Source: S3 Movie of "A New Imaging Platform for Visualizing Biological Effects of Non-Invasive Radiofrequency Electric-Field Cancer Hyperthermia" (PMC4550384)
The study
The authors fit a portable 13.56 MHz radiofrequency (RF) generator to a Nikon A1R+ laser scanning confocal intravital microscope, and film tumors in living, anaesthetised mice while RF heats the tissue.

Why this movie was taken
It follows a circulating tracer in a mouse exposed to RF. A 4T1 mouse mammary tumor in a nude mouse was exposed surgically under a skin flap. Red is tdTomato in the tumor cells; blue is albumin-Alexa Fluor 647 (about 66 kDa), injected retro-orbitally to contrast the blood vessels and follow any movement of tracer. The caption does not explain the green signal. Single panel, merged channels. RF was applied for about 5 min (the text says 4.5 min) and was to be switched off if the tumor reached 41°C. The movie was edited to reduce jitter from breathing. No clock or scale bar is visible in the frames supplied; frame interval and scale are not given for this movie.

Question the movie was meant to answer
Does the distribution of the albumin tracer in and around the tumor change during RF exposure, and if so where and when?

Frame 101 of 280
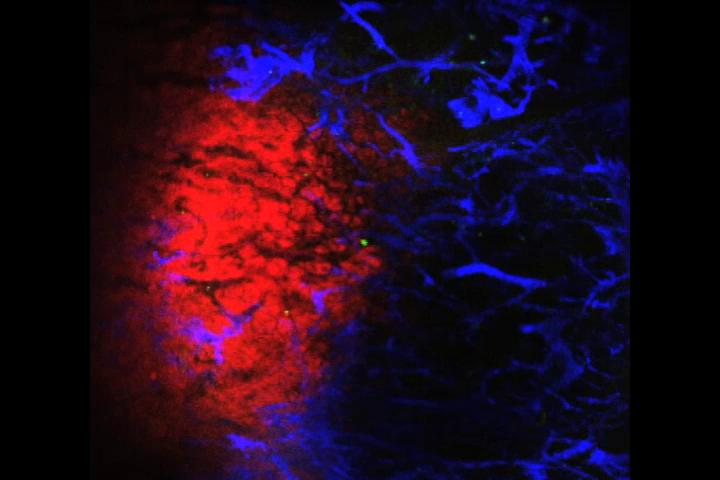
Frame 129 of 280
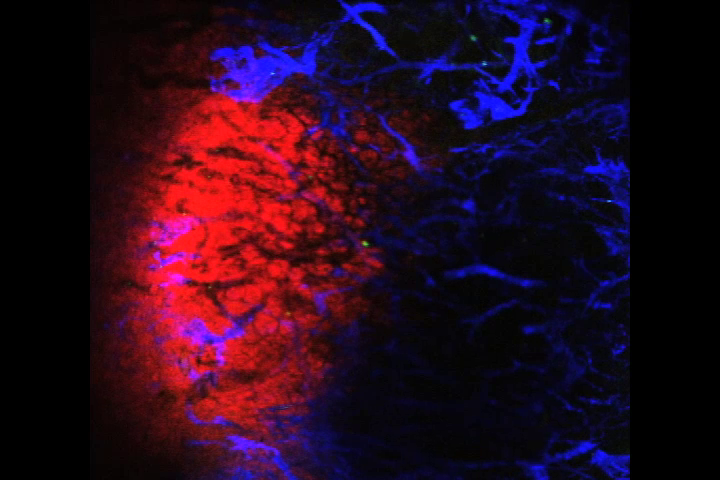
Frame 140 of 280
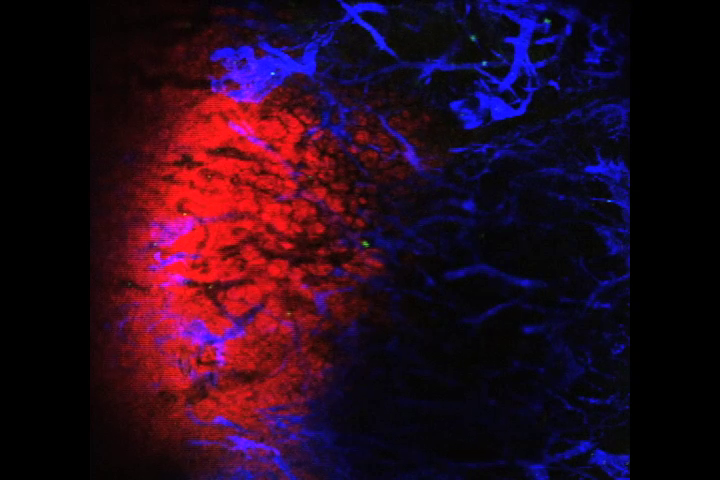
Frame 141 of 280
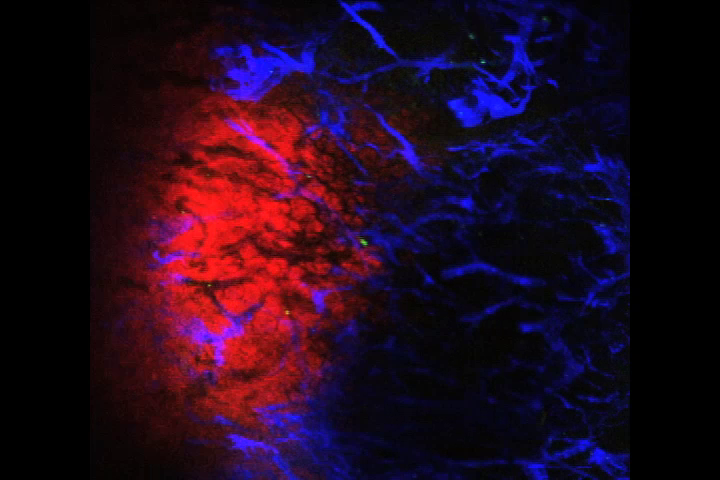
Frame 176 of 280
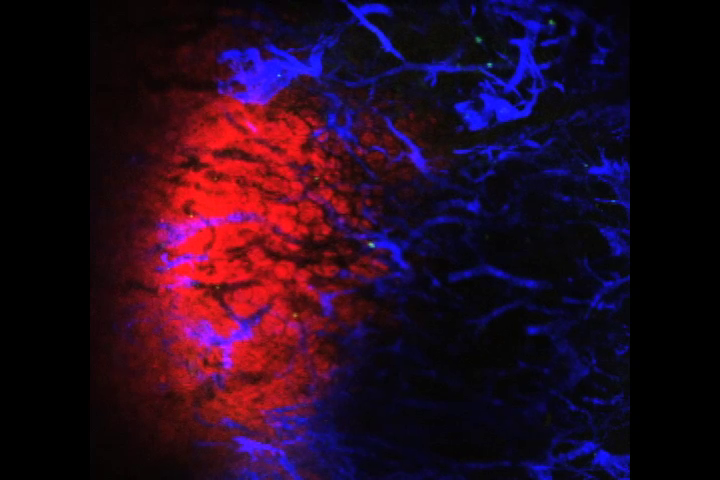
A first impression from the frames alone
The one abrupt scene change falls exactly halfway, suggesting two joined recordings. Between frames 140 and 141 the tissue shifts, tdTomato drops and the diagonal tumor vessel becomes continuous, all at once. The movie has 280 frames, so the break separates two runs of exactly 140. A breath or twitch would land there only by chance. Two concatenated acquisitions, possibly with an unseen gap or an RF change between them, would explain it. This is inference, but it matters: any filling across the join may have taken an unknown time, and the two halves may be different RF conditions.

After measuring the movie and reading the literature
Mid-movie jump is probably a focus change
The movie really does jump once at its middle, but the tumor image returns to how it looked about 40 frames earlier while the dye front in the one vessel we could measure carries on without a visible gap, so a change of focus depth fits better than two recordings joined together, although without time stamps a join cannot be ruled out.

What cannot be tested comes first: there are no timestamps, focus log or RF log, so the cause of the jump is inferred.

The jump itself is real and is the only one of its kind among 279 frame steps. After alignment, blue correlation is 0.917 at frames 140-141 and at least 0.985 everywhere else, and tdTomato falls by about eight times its usual variation. The first reader's observation stands; the inference of two joined runs of 140 is not supported.

What changed looks like depth. The tumor image at 141 matches frame 102 (r=0.997) far better than frame 140 (0.944). The tumor rim darkens while the centre does not, unlike a gain change, and sideways movement is only about 2 pixels. Frame borders and red noise are unchanged; blue noise rises somewhat. The depth reading is not perfect: host-side blue matches frame 117 better than 102.

Time seems to run on. In the one dye front that could be measured, 1 of 1, extrapolation predicts 100 pixels at frame 141 and the front is at 98, with a scatter of 2.6. Its forked tip looks the same on both sides. Against this, the front then stands still and retreats, so stalled flow or a hidden advance and return could mask a gap. Brightness is no help: of ten newly lit patches, five rise and five fall across the step.

The halfway argument is weak. S4, another cut of the same recording, has the jump at 167 of 296 and holds 41 frames from before S3 begins. The midpoint is therefore a property of how S3 was trimmed. An editor could still have trimmed two clips to equal length.

The paper mentions only removal of respiratory jitter, and Fig 7, the one figure of this experiment, does not mark the jump. The nearest paper opened, a 2016 study with a similar RF-microscope setup, says focus moved with breathing and thermal expansion and was adjusted in real time. I put a focus or tissue-height change at 72%, a join with a short gap at 20%, and one with a long gap or RF change at 8%.

Practical lesson: brightness before and after frame 140 should not be compared directly. A lead remains from one vessel: it filled up to the jump, then emptied tip-first while a neighbouring vessel brightened. That may be flow reversal or re-routing, but the depth check for it is missing.

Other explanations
(a) Two acquisitions joined, short gap, or frames cut at a refocus-and-restart: about 20%. For: clean step with no transition frame in either export; focus is often reset between recordings; an editor could trim clips to equal length. Against: S4 puts the same break at 167/296 and contains 41 frames before S3's first frame, so the exact midpoint depends on where S3 was trimmed; borders and red noise unchanged.
(b) Joined with a long gap or a change of RF: about 8%. Against: 1 of 1 front advanced by about one frame's worth and its forked tip has the same shape. For: the front turns round close to the break. RF state is untested.
(c) A single breath or twitch: rejected as a transient, because the new view persists; a lasting tissue shift is inside the best explanation.
(d) Removal of jittered frames: compatible with the best explanation and with (a); the paper says the movies were edited.
(e) RF pickup by the motorized stage: reported by the authors as solved; untested.
(f) Detector gain or laser change alone: does not fit the uneven change and unchanged red noise.

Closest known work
PMC4927593 (opened in passages), nearest: RF-intravital imaging of 4T1 tumors with albumin-647. Same: focus moved by breathing and RF thermal expansion, adjusted by hand during capture, repositioning not exact. Differs: it does not discuss this movie or date any refocus. What is left as new is only locating the step in S3/S4 and bounding it with a dye front. PMC4550384 (source, opened): reports jitter editing only. PMC3543396 (opened, but my find terms gave no match): movement-artifact filtering, background. PMC7187339 (listing only): motion artefacts in intravital microscopy. Three searches for flow reversal or intermittent tumor flow gave nothing close; such flow is known in the field, from memory, not tested.

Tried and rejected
Noise fingerprint to tell whether S3 and S4 sampled different raw frames: inconclusive, as best and second-best matches are too close. Scan tear in frame 141: none. Border and noise change: none in borders or red; blue noisier. Brightness continuity in other patches: ran, not continuous (5 up, 5 down), not usable for timing. Local depth check for the emptying vessel: output cut off, not claimed. Clock from Fig 7F: by eye only. First tip measurement was clipped at the path end and redone on a longer path; outliers at frames 115 and 139 came from signal beyond the vessel tip and were cut off.

